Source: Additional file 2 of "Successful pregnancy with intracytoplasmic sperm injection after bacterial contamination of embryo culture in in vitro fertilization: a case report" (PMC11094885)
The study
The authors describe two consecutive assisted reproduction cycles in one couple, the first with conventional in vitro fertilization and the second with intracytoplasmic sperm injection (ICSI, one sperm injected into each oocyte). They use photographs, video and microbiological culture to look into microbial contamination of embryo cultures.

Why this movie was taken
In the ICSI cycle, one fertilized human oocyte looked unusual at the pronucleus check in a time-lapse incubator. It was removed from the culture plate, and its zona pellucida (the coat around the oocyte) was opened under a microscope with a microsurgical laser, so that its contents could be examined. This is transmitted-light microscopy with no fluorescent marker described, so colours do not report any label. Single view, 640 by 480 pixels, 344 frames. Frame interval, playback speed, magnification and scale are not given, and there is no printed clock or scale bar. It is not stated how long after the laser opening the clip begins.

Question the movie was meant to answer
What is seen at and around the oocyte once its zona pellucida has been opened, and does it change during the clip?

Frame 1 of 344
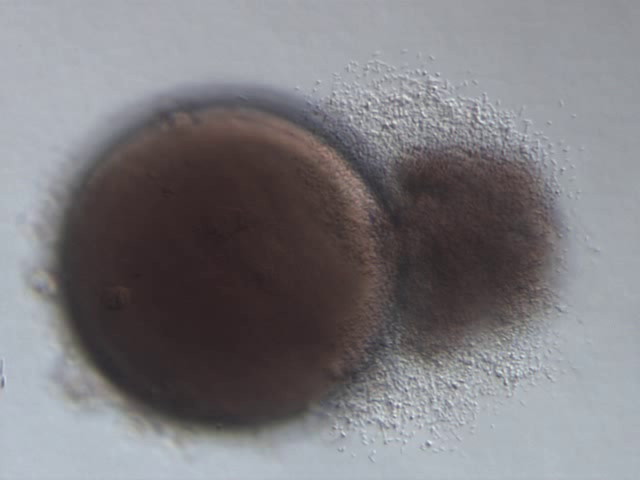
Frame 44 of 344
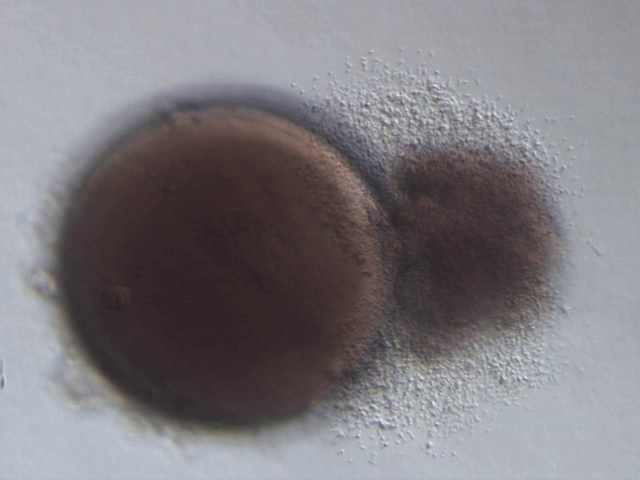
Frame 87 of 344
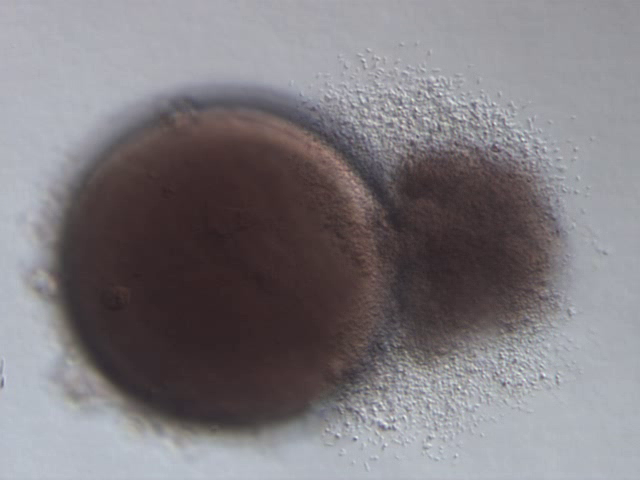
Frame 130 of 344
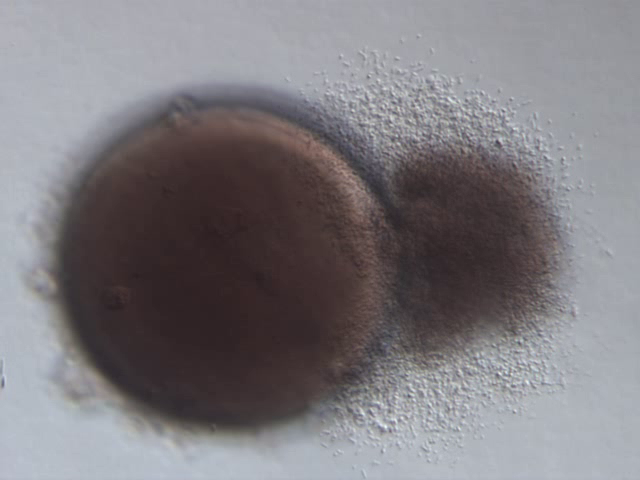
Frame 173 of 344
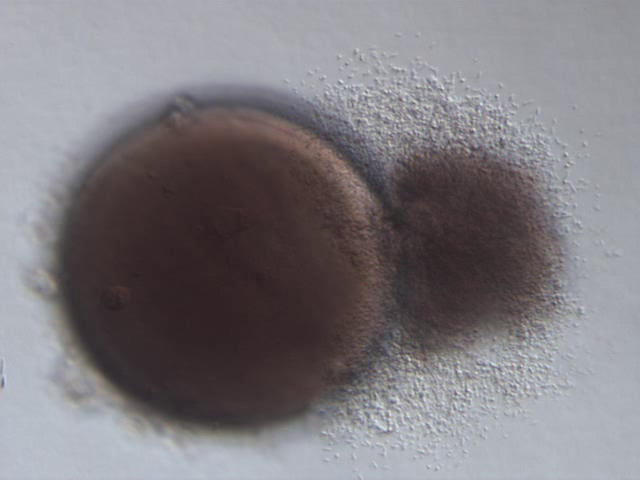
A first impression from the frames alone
The spread may be a dilation shared through the cloud rather than outflow from the breach. Seen: the notes record grains separating in all directions, the outermost moving at least as far as inner ones, and grains on the facing oocyte margin sliding the opposite way. The pace barely slackens. Established: in a thin layer of constant thickness fed by one small source, drift should become slower with distance. Inference: if outer grains are truly faster, material must be added or spaced out throughout the layer, for example by grains settling from a heap, a hydrating gel or bacterial matrix swelling, or cells jostling apart. This weakens the earlier preference for slow discharge, though discharge could still feed the heap.

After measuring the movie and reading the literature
Bacteria from an opened egg fan out steadily
In one clip of one infected human egg, all 359 tracked grains in the loose layer around the emerged heap moved outward from a region inside the heap at a nearly steady pace, and the layer thinned as it spread, but whether extra grains also joined it, and what drives it, cannot be told.

Three limits come first. There is no side view, clock or matrix stain, so cause and supply are untested. A test of whether grains are added to the free layer was run and does not decide. The evidence is one oocyte in one clip.

The bacteria around the opened oocyte do spread, and this is not optical. To about frame 173 focus is steady and debris moves 0.2 pixel or less, while grains travel 2 to 12 pixels per 100 frames. In the loose layer 359 of 359 tracked grains moved outward; on the facing oocyte shoulder 64 of 64 moved the opposite way. The centre lies roughly 25 to 35 pixels inside the mass from its contact with the oocyte, although 6 of 29 tracks in the left mass disagree and fits to outer grains alone shift it toward the contact. The breach cannot be seen.

The reader's claim that outer grains move at least as far as inner ones holds clearly in two of five directions, and above the mass speed tends to fall outward (0.83, interval 0.67 to 1.00). A constant-density sheet fed from a point is outside the interval in three directions and at its edge in two. Across the rim speed is near flat, and the pace barely changes: 6.75, 7.69 and 6.34.

The reader inferred that material is added or spaced out throughout the layer. Spacing out is supported: in a patch followed with its grains, area rose 11.0% and detected density fell 6 to 10% at all five detector settings. Addition is undecided. Counts fell above the mass and rose about 10% below it, and synthetic layers show that the detector saturates when grains are dense, so a thinning layer can seem to gain grains.

Dilation shared evenly through the cloud is not what is seen. Divergence is strongest in the mass and at its rim, and outside is about what a constant-speed fan must have. Motion is collective, with little scatter between neighbours beyond tracker wander, so jostling is a poor main cause; weak linkage by a matrix remains possible.

Discharge is not ruled out. The mass keeps its area and darkens by 2.1%, while the oocyte does not measurably shrink. Hidden feeding or slow slumping of a thick heap would both fit.

The best account is a heap that creeps outward and thins into a fan, with its supply unresolved. The paper reports only that bacteria emerged. Edge-fast layers are known in growing E. coli colonies, under a different driver. This is probably ordinary physics in a rare setting.

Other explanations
1. Small in-plane source at the breach, constant layer density (v~1/r). Against: fit cost 4096 versus 1954 for linear from the same point; outside the interval in 3 of 5 sectors; detected density falls. For: upper and lower-right sectors lie at the edge of its prediction. About 5%. Hidden discharge beneath the heap is not excluded.
2. Swelling of one gel or matrix. For: straight paths (0.92); neighbour scatter 1.83 px over 164 frames against 1.33 px tracker wander on static texture; linear is the lowest-cost of three fixed laws for outside grains (693.8 against 789.6 and 790.6). Against: speed depends more on direction than distance, and divergence is uneven. About 15%; no matrix stain.
3. Grains added to the free layer by settling or division. For: lower-sector counts +8.7 to +11.5%. Against: upper counts -4.2 to -8.3%, whole patch only +1.6 to +5.0% while area rises 11.0%. Saturation alone could give an apparent rise when a layer thins. Division is unlikely if the hand-refocused clip is real time (inference; interval not given). About 12% as main cause; a minor contribution cannot be excluded.
4. Cells jostling or swimming apart. Against: 359 of 359 outward, straight paths, small excess scatter. About 5%.
5. Focus, magnification or stage artefact. Against: static oocyte and debris, steady focus to frame 173. About 1%.
6. Medium current or convection. Against: four debris patches are still, but they may be attached, so suspended flow is untested. About 5%; could explain the faster lower-right side.

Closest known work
PMC11094885 (opened): same movie; reports that bacteria emerged. Left as new: only the measured motion and thinning in this one clip.
PMC12106844 (opened, passages), nearest on spreading: E. coli colonies on agar; in simulation horizontal velocity is confined to the peripheral monolayer and highest at the edge, driven by growth. Same: a thin outer layer moves outward around a thick interior. Differs: hours of growth on agar against a short liquid clip in which edge-fast motion holds in only 2 of 5 sectors and the driver is untested.
PMC4366508 and PMC11079021 (abstracts only, not opened): creep of granular beds, general analogues.
PMC5854415 (abstract only, not opened): Chlamydia leaving host cells by lysis or extrusion; spreading not addressed in the abstract.

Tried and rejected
My first version claimed grain number is conserved in the free layer and nothing is added. Withdrawn: the detector saturates and upper and lower sectors change in opposite directions. First correlation pass with a 25-frame lag left gaps in fast regions; replaced by a 12-frame lag. A single power law was rejected because the exponent depends on the assumed centre (0.53 inside the mass, 1.09 from the contact). Frames 184-306 excluded for refocusing. A five-frame count was too noisy. Oocyte deflation sought, none found. A check returned nothing and was rerun as 29-31. Literature searches gave no matching measurement.

